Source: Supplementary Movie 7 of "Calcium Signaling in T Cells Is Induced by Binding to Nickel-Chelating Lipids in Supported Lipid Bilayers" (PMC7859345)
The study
The authors drop Jurkat T cells, a human T-cell line, onto artificial lipid bilayers on glass. The bilayers contain nickel-chelating lipids, commonly used to anchor His-tagged proteins. They vary the lipid amount, the protein ligand and surface blocking, and record calcium in the cells.

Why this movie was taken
It is one condition in that comparison. The bilayer has 10 wt% nickel-chelating lipid, carries rat CD2 (2321 molecules per µm²), and was blocked with bovine serum albumin (BSA) before cells were added. The cells express non-signalling rat CD48, which binds CD2. They are loaded with Fluo4-AM, a dye that brightens when intracellular calcium rises; CD2 is not shown. Single grey panel, epi-fluorescence, 10x objective. Recording starts when cells are added; 150 frames, about 5 s apart, 750 s in total. Scale bar 50 µm.

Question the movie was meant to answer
On this surface, do the cells show calcium signals, and if so how many and when relative to arriving?

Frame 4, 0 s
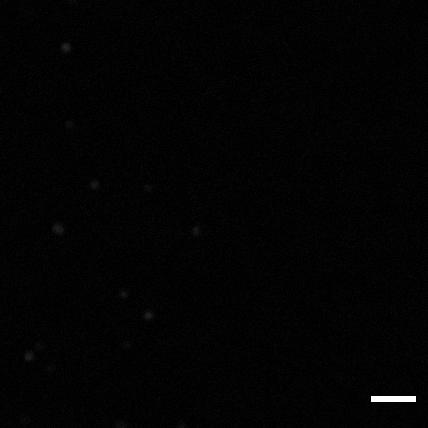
Jurkat T cells are just arriving on a bilayer that offers them adhesion but no listed T-cell receptor ligand, and most of those in view look to be near resting calcium. Rat CD2, probably held on the nickel lipids by a His tag as in related work (PMC8633712), should bind the cells' rat CD48 and draw the two membranes close together, while the non-signalling CD48 should pass no message inward itself. In T cells generally, receptor triggering activates Lck and ZAP-70, then PLCγ1; the IP3 it makes empties the ER calcium store, and STIM proteins open Orai channels in the plasma membrane to sustain the rise. Fluo-4 reports the outcome. A signal here would therefore need another trigger, such as CD45 leaving tight contacts and letting receptors become phosphorylated without ligand, as reported on other rat CD2 bilayers (PMC7820804), or nonspecific contact with nickel lipid or exposed glass, which BSA should limit.

Some fifteen cells, each roughly 10 µm across as expected for rounded Jurkats, glow only faintly. One near the top has dimmed by about a third in place over the last two frames, so its calcium was probably raised when it arrived and is now falling. The other differences in brightness may reflect uneven dye loading, so a single frame cannot rank calcium levels. Much of the surface is still empty, so most landings should lie ahead.

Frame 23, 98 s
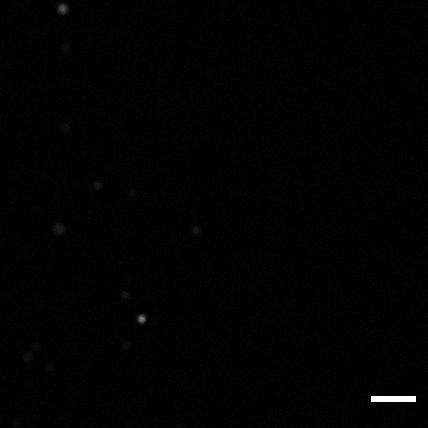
Two T cells have switched on a calcium signal. One drifted in at the top edge and one slid sideways beside a dim neighbour; both stopped by about 31 s, probably held as CD2 engaged CD48. Fluo-4 stayed low at first, then climbed steeply in the edge cell between 62 and 72 s, to about ten times its starting level, and in the other between 72 and 87 s, to nearly five times. Both are still raised, though the edge cell has already lost some 40% from its peak. Neighbours do not brighten, so a focus change or a shared stimulus is unlikely. The lag of tens of seconds after arrest would suit a contact-triggered cascade of store release followed by Orai entry, but the dye cannot distinguish ligand-independent receptor triggering from nonspecific surface contact.

Most other cells stay dim although stationary, so arrest alone is not enough here. Two cells instead fade in place to half or less of their brightness at 0 s, one near the top by about 36 s and one at lower left between 67 and 98 s. The remaining residents hold level, so bleaching is unlikely; these two probably arrived with raised calcium and are recovering, although dye loss cannot be excluded. Few new cells have landed.

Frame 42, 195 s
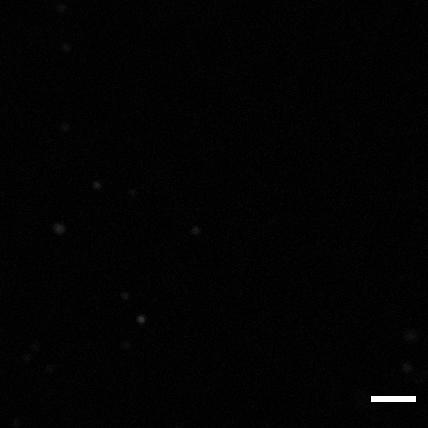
Both responding T cells are bringing their calcium back down, on different schedules. Fluo-4 in the top-edge cell weakens from 98 to 128 s and is near the level of its resting neighbours by 149 s, so its rise lasted roughly one to one and a half minutes. The other responder stays bright until about 128 s, then declines slowly and is still above most neighbours at 195 s. Non-responding cells hold their faint level, so bleaching is unlikely to explain this, although dye leakage from a single cell cannot be excluded.

In T cells generally, PMCA and SERCA pumps clear calcium once IP3 falls and Orai entry shuts down. Here the trigger was probably too weak or brief to sustain entry, but the dye cannot show which step failed.

No resident cell has newly switched on, even after three minutes of stationary contact for several of them. Two dim cells have appeared near the right edge between 180 and 195 s, too recently to judge their response.

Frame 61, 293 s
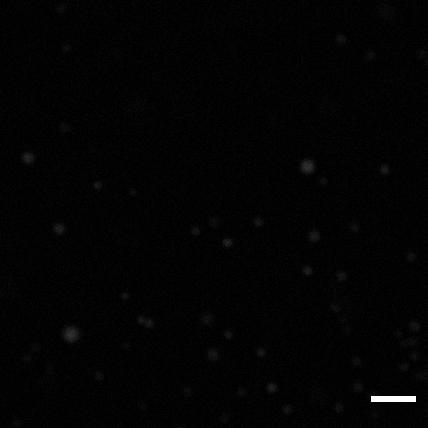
The main wave of T cells is now settling, raising the population in view from about a dozen to several dozen, while the second responder completes its calcium recovery. That cell's Fluo-4 falls to near its neighbours' level by about 226 to 241 s, so its rise lasted roughly two and a half minutes before pumps, probably PMCA and SERCA, outpaced entry. A newcomer has since settled against it without brightening it again.

Most arrivals sharpen from haze into dim, steady cells, so landing itself does not raise calcium at once. Three newcomers are brighter. One at the left appears hazy at 211 s, is focused by 226 s and then holds steady, so it shows no clear second rise. The other two are still coming into focus between 277 and 293 s. Their brightness could reflect heavy dye loading, calcium already high before contact, or an early response.

The earlier responses took tens of seconds, so many newcomers cannot yet be called silent. Long-settled cells remain unresponsive.

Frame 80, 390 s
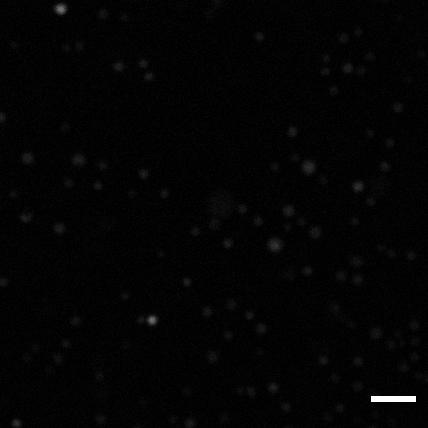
A small minority of T cells now fire calcium signals, most of them long after settling, while landings continue and the population in view more than doubles to about 125. A cell at the lower-left edge, dim and in place since the first seconds, rises about tenfold between 329 and 339 s, then falls to half by 390 s; it waited over five minutes. The right-hand cell of a touching pair, dim since about 285 s, brightens from 365 to 380 s and stays high; its partner stays dim. The top-edge resident switches on between 375 and 385 s. It kept its place as a dim cell after its first rise, so this is the earlier responder firing a second time, about five minutes later. Triggering is therefore rare, can come late, and can recur in one cell.

One of the bright newcomers was already bright while hazy, focuses by 308 s and falls to near resting level by 344 s. Calcium was therefore probably raised before firm contact, and heavy loading alone cannot explain it. The other holds nearly steady, which suits heavy loading. A further newcomer arrives bright and hazy at about 380 s and is still sharpening. Most cells remain dim, so CD2 adhesion rarely suffices.

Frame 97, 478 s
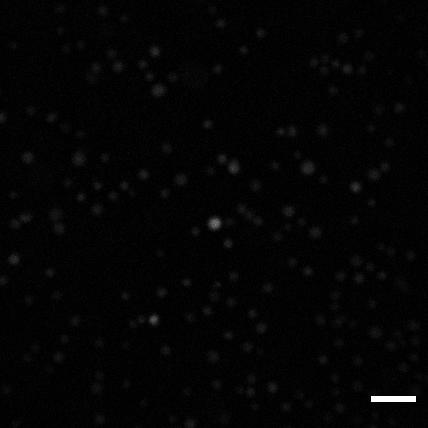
Calcium signalling remains sporadic: the settled population grows to about 190, yet only two residents clearly switch on, in different places and at different times. One at lower right, in place since about 250 s, jumps from resting Fluo-4 to bright between 396 and 406 s and is nearly back by 450 s. Another near the centre, dim and in place since about 270 s, fires within one frame between 473 and 478 s, so it waited over three minutes on the surface.

Recovery also varies. The top-edge resident nears baseline by about 455 s, a little over a minute after its onset, while the touching-pair cell declines slowly and is still about three times its resting level after some 100 s. The short spikes may be mostly store release with little sustained Orai entry, and the longer one continued influx, but Fluo-4 cannot separate them.

The newcomer that arrived bright at 390 s falls steadily to resting level by about 440 s without any rise after contact, a second case of calcium probably raised before firm contact. Other neighbours stay dim, and most new arrivals settle without a rise. More CD2-held cells therefore do not produce a synchronous response, suggesting that rare triggering, rather than adhesion, limits signalling; spontaneous spikes remain possible.

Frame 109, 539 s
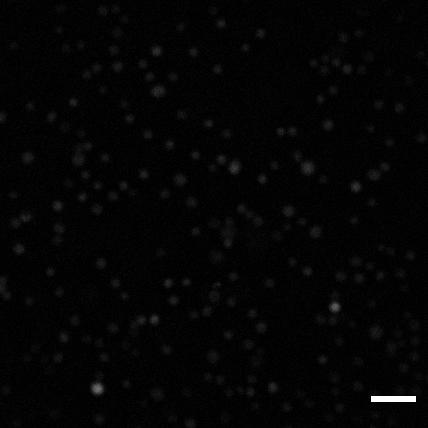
Calcium signalling in these T cells stays rare and transient: as one spike ends, two other residents switch on far apart. The central responder holds its calcium until about 498 s, drops sharply by 509 s and is near resting by 519 s. It stays in place as a dim cell, so it recovered rather than detached, after a rise of under a minute. The touching-pair cell is still easing down, at about twice its resting level some 160 s after onset.

A cell at lower left and another at lower right, dim and in place for about two and nearly five minutes, jump in Fluo-4 between 519 and 529 s and stay bright. They sit over 250 µm apart with quiet cells between them, so their shared timing is probably coincidence.

Only these two of more than two hundred cells are now strongly raised, and new arrivals still settle dim. Jurkats lack PTEN, which leaves the PLCγ1-activating kinase Itk constitutively at the membrane, and they give exaggerated receptor-induced calcium responses (PMC2673025). That could lower the threshold for both spontaneous spikes and ligand-independent receptor triggering, so the two remain equally open; a no-CD2 surface would help separate them.

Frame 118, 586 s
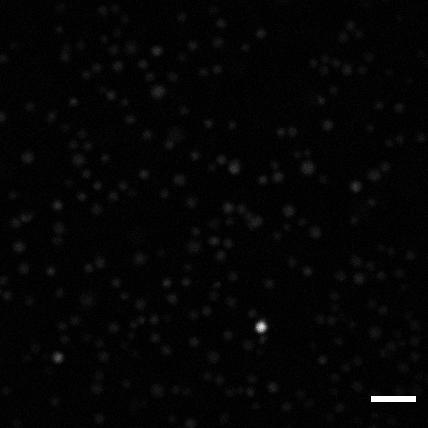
The T cells again trade one pair of calcium spikes for another, so signalling stays confined to single cells. The two responders active at 539 s recover at different rates: Fluo-4 in the lower-right cell is near its neighbours' level by about 565 s, some 45 s after onset, while the lower-left cell declines more gradually and is near resting by 580 s. Such short rises suit a burst of store release cleared by pumps, with little sustained Orai entry.

Two other residents, one below centre and one near the lower left edge, dim and in place for about four and nearly five minutes, then jump between 580 and 586 s. The one below centre outshines either earlier responder at 539 s and reaches some seven times its resting level within about 5 s, which probably reflects regenerative IP3-receptor release; the other is still only about three times its own.

With about nine resident onsets since 330 s, one or two pairs within 5 s of each other are expected by chance, so this second near-simultaneous pair still fits coincidence. Cells between the two stay quiet, arguing against a spreading signal. Newcomers still settle dim.

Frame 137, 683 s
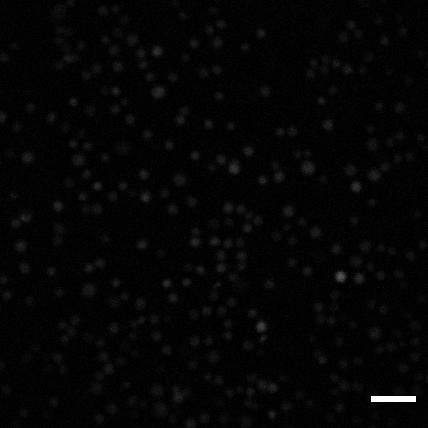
Calcium signalling stays rare and mostly asynchronous: four more resident T cells fire clearly. A cell left of centre, dim and in place since the first frames, rises about eightfold between 596 and 606 s, having waited some ten minutes; it holds about two thirds of its peak until about 652 s and is approaching resting Fluo-4 by 683 s. A lower-left resident begins to rise at about the same moment, peaks at 611 s and is back by about 637 s. It lies some 30 µm from the responder that fired at 586 s, but another cell about as close stays quiet, so spread between neighbours is not supported. One of a close pair below centre fires between 622 and 632 s and is nearly back by 673 s, while its partner stays dim. The fourth, toward the right, in place for about seven minutes, switches on only between 678 and 683 s.

The abrupt responder below centre declines gradually and remains over twice its resting level after about 100 s, so a fast onset, probably store release, can precede prolonged elevation, perhaps through Orai entry. The earlier lower-left responder recovers by about 652 s.

Newcomers still settle dim, so CD2 adhesion alone seldom suffices, though spontaneous Jurkat activity remains possible.

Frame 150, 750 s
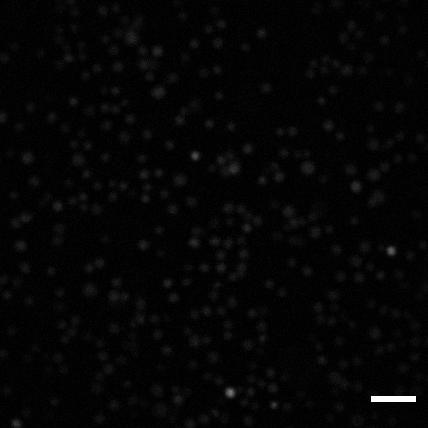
Signalling ends the recording as it ran throughout: single T cells fire on their own clocks while the CD2-bound majority stays quiet. The right-hand responder peaks near 688 s and is near resting Fluo-4 by about 719 s, a rise of under a minute, so its pumps soon outpaced release and entry. The prolonged responder below centre also recovers, roughly two minutes after onset.

Four residents, near resting at 683 s, then switch on. One above centre climbs gradually over some 35 s, to three times its resting level by 724 s. One near the right edge and one near the bottom, far apart, both jump about tenfold within roughly 10 s, between 724 and 735 s. The cell in the lower-left corner rises only by 750 s. It is the edge cell that flared at 339 s, in place and dim in between, so it is firing again nearly seven minutes later. The slow climb suggests gradual recruitment of release or Orai entry, and the fast ones a more all-or-none burst.

Overall, nineteen clear rises in seventeen residents among more than three hundred cells, all a minute or more after each cell appeared, make CD2–CD48 adhesion a weak trigger on this surface. Whether these are ligand-independent receptor triggering, residual nickel-lipid contact or spontaneous Jurkat spiking needs the other conditions.

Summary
Jurkat T cells settle on a surface that offers adhesion but no listed receptor ligand, and most keep resting calcium. CD2 on the bilayer probably holds them through CD48, though the movie does not show that bond. Some fifteen cells are present at 0 s. Two fire between 62 and 87 s, tens of seconds after coming to rest, and recover over one to two and a half minutes. From about 250 s many more cells land, yet signals stay scattered: single residents fire from about 334 s to the end, usually with quiet neighbours.

Fluo-4 climbs within about 5 to 35 s, then falls over half a minute to nearly three minutes. In T cells generally, IP3 releases stored calcium, Orai channels prolong the rise and pumps clear it. The brief rises probably reflect store release without much sustained entry. By 750 s more than three hundred cells are present, only four clearly raised by a recent rise.

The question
Yes, some cells signal, but few. I count nineteen clear rises in seventeen residents, two of which fired twice, so about 5% of the cells. Onset comes about one to ten minutes after a cell appears, with a median near four minutes. No burst accompanies the landing wave.

The study's companion recordings put this in context. By one common brightness threshold, about 7% of cells signal here (bright newcomers included), against 38% on the unblocked 10% nickel bilayer with CD2 and 35% on the unblocked ligand-free one. A BSA-blocked bilayer with the L3-12 protein gives about 5%, matching the 0.05 in its legend. CD2 is therefore not needed for frequent signals on unblocked nickel bilayers, nor sufficient for them after blocking. Most signals on the unblocked surfaces probably come from nonspecific contact, with nickel lipid or exposed glass, that BSA masks. CD2 density also differs between the two CD2 movies and each is a single recording, so this is strong but not conclusive. The trigger of the residual rises stays open: rare ligand-independent receptor triggering, as reported on other CD2 bilayers (PMC7820804), leftover nonspecific contact or spontaneous spiking. Late arrivals were watched too briefly to call silent.

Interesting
Some residents fire very late or repeatedly. The cell left of centre sat dim from the first frames until about 600 s. The top-edge cell fired at 72 and 385 s, and the lower-left corner cell at 339 and 750 s, each staying in place in between. Recurrence suits rare random triggering better than one slow maturation of the contact. I am confident of the delays and repeats, less so of their cause. Longer single-cell tracking would show whether firing probability changes with contact time.

Two newcomers were bright while still hazy and fell to resting level, by about 344 and 440 s, and two cells present at 0 s also faded while others held level. Calcium was probably raised before firm contact, which fits background Jurkat activity or the stress of being added. Imaging suspended cells and cells on a BSA-blocked, CD2-free, non-nickel bilayer would give the spontaneous rate.

Response lengths differ: lower-left and lower-right cells recovered in about 35 to 45 s, while the touching-pair cell was still twice its resting level after 160 s. The variation is clear; assigning it to differing Orai entry is a guess. Calcium-free medium or Orai inhibition should selectively shorten the long responses, and a ratiometric sensor would remove dye-loading differences.

